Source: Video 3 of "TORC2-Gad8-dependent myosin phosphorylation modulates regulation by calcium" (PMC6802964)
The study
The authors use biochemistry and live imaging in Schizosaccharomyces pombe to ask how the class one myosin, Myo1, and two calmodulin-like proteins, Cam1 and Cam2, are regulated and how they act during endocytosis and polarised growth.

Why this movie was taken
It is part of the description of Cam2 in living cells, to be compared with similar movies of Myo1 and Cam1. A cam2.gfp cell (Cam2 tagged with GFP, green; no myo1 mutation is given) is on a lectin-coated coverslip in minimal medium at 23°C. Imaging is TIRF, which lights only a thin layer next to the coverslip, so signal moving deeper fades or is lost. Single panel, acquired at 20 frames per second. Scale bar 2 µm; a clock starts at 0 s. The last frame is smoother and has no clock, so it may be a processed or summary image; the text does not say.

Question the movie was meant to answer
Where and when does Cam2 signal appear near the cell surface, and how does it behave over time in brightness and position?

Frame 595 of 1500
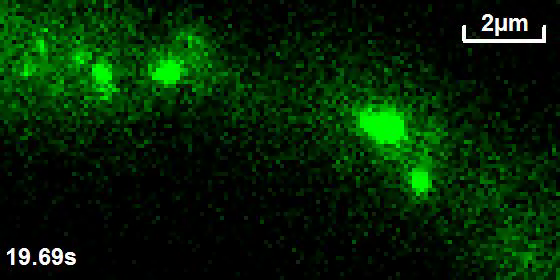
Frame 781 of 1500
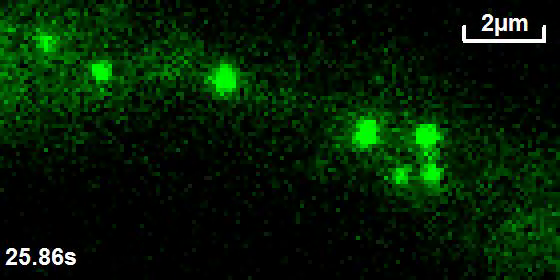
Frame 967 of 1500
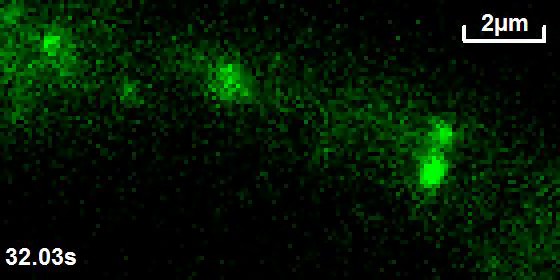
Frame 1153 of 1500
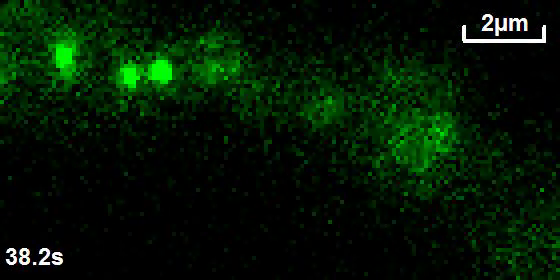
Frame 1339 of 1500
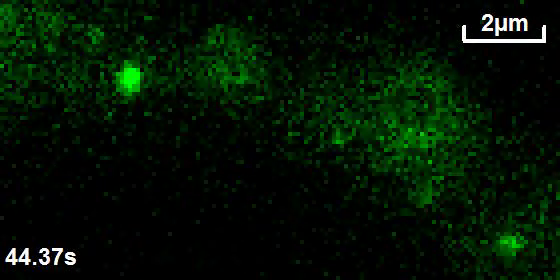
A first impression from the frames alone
One Cam2 focus may fuse with, or hand material to, its anchored neighbour. At 29.24 s the cluster holds two separate round foci. At 30.64 s the one farther from the cell margin has left its place. The gap is filled by one elongated bright body, roughly twice as long as the earlier neighbour and centred between the two old positions, and a weaker spot lies to the other side. By 32.03 s the body is compact again at the neighbour's site. The notes report only the elongation and the surviving outer spot. One reading is that the leaving focus split or shed a vesicle that touched the neighbouring patch and gave it Cam2. In other fission yeast work, existing actin patches supply filaments that start new ones, so contact could matter. A third site igniting between the two, or optical overlap, would look similar, and saturation hides any brightness gain.

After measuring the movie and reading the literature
Departing Cam2 spot slides beside its neighbour
In one fission yeast cell, one bright Cam2 spot left its place, slid roughly 0.3–0.5 µm until its image overlapped a stationary neighbour, and mostly faded without a detectable gain in the neighbour during the overlap, which looks like ordinary vesicle departure rather than a hand-off of material.

Limits first. This is one event in one cell. Depth, membrane fusion and actin were not measurable, and the display is clipped, so a small transfer of Cam2 cannot be ruled out.

The event is real. At frame 883 two Cam2 foci sit about 0.8 µm apart. Over about frames 900-931 the upper focus moves towards the stationary lower one, and the elongated body at 910-928 is their overlap. The slope alone could mislead: a simulated cross-fade between fixed spots gives the same fitted path. Fit error separates them. The data favour movement by 0.28M, inside the simulated slide range (0.24 to 0.34M) and of opposite sign to fades, with 9 of 11 frames favouring movement; only one middle position was simulated. The weak outer spot was present by frame 883, so it was not shed by this move.

Did the neighbour receive material? Not measurably during overlap. The moving spot falls from 271 to 108 while the neighbour reads 244, 224, 210 and 240, and the sum drops from about 500 to 348. Added signal of 150 or more would have been seen, 100 marginally, 50 not. A far-side half-ring that had tracked the neighbour's growth stayed flat.

Evidence the other way: at frames 979-1009 the neighbour brightens briefly as a dim remnant is lost, with summed signal about constant. Its largest 1-s change, 35, is within the range at other foci (34, 46, 15, 62), although two of those traces include growth or decline. Late partial absorption keeps 7%.

A weak spot also came alongside the same neighbour at frames 826-844 and a weak spot left at 859-886; whether it was the same one is uncertain.

Displaced endings occur in 8 of 24 ended Cam2 tracks in Video 3 and 5 of 17 in Video 4, against 2 of 21 Myo1 tracks in Video 2. These are one cell per movie and some swaps may remain. A contact count found 0 of 13 near another focus, but it missed the known event, so it carries no weight.

The source paper already describes Cam2 spots that are still, then leave with the vesicle and wander near the membrane. It excludes close-by events from analysis and, in what I read, does not discuss contact. The nearest other papers opened describe irregular movement after scission and vesicle-endosome association in budding yeast.

Verdict: ordinary departure beside a busy site. Seen: movement, overlap, no detectable gain at overlap. Untested: fusion, depth, cause of the fading.

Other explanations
1. Hand-off of most of the moving spot's Cam2 at contact: 0 of 1; no neighbour gain, sum falls about 30%. About 3%.
2. Late partial absorption of the remnant near frame 979: not excluded (0 of 1 shown). For: summed signal about constant from 931 to 1009 and half-ring rises. Against: the rise is gone by 1012-1039, swings of similar size occur at other foci, the two-spot split is unstable, and the neighbour changed from 279±8 to 239±5 before the move. About 7%.
3. A third site lighting between two fixed spots: simulated cross-fades have the opposite sign of fit difference from the data. Only one middle position, (425,159), was simulated, and a fade at other positions or with several sites was not. About 3%.
4. Saturation, drift, repeated frames: the neighbour stays put and no repeats were found; clipping limits the brightness claim, not the movement. About 2%.

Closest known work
Nearest: PMC6802964 (source, opened): same lateral departure of Cam2 vesicles. What is left beyond it is one vesicle overlapping a neighbouring site in the image, which needs no new mechanism.
PMC6908435 (opened, passages): patches in both yeasts show irregular movement after inferred scission; different markers; no neighbour contact in the passages read.
PMC4775215 (opened, passages): budding yeast vesicles meet early endosomes, stable in a pan1 mutant; different species and target.
PMC6977972 (opened, passages): single-molecule tracking; neighbouring spots merging is a tracking nuisance.
PMC7707826 (opened, one passage; abstract read): Dip1 and Wsp1 seed filaments; no patch contact in what was read.
PMC6238581 (opened, passages): Arp2 phosphorylation; mother filaments mentioned, no patch contact.
The first reader's claim that existing patches supply filaments to new ones was searched and no report was found; it stays untested here.

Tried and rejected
- Kymograph slope and fitted path as proof of sliding: rejected, because a simulated cross-fade gives the same path.
- Free three-spot fits often hit the width limit; fixed-anchor fits used instead.
- Tracker scoring movement towards the nearest neighbour: cosines near 1 came with end displacement close to neighbour distance, so identity swaps; rejected.
- Stricter tracker with swap filter: Cam2 displaced ends 8 of 24 (Video 3) and 5 of 17 (Video 4), Myo1 2 of 21. Before the filter: 38%, 35%, 9%. The filter does not guarantee all swaps are gone (one remaining track moved 1.21 µm).
- Contact count: 0 of 13 clean Cam2 tracks ended within 0.5 µm of another focus, 2.9 expected by rotating the displacement. Biased low because close pairs merge in the detector, and it scores the known event as 0.59 µm, so it fails its positive control and counts neither way.
- Three-frame refits of the remnant were unstable, with the second spot often at its limit.
- Video 7 not analysed: slower maximum projections merge depths.

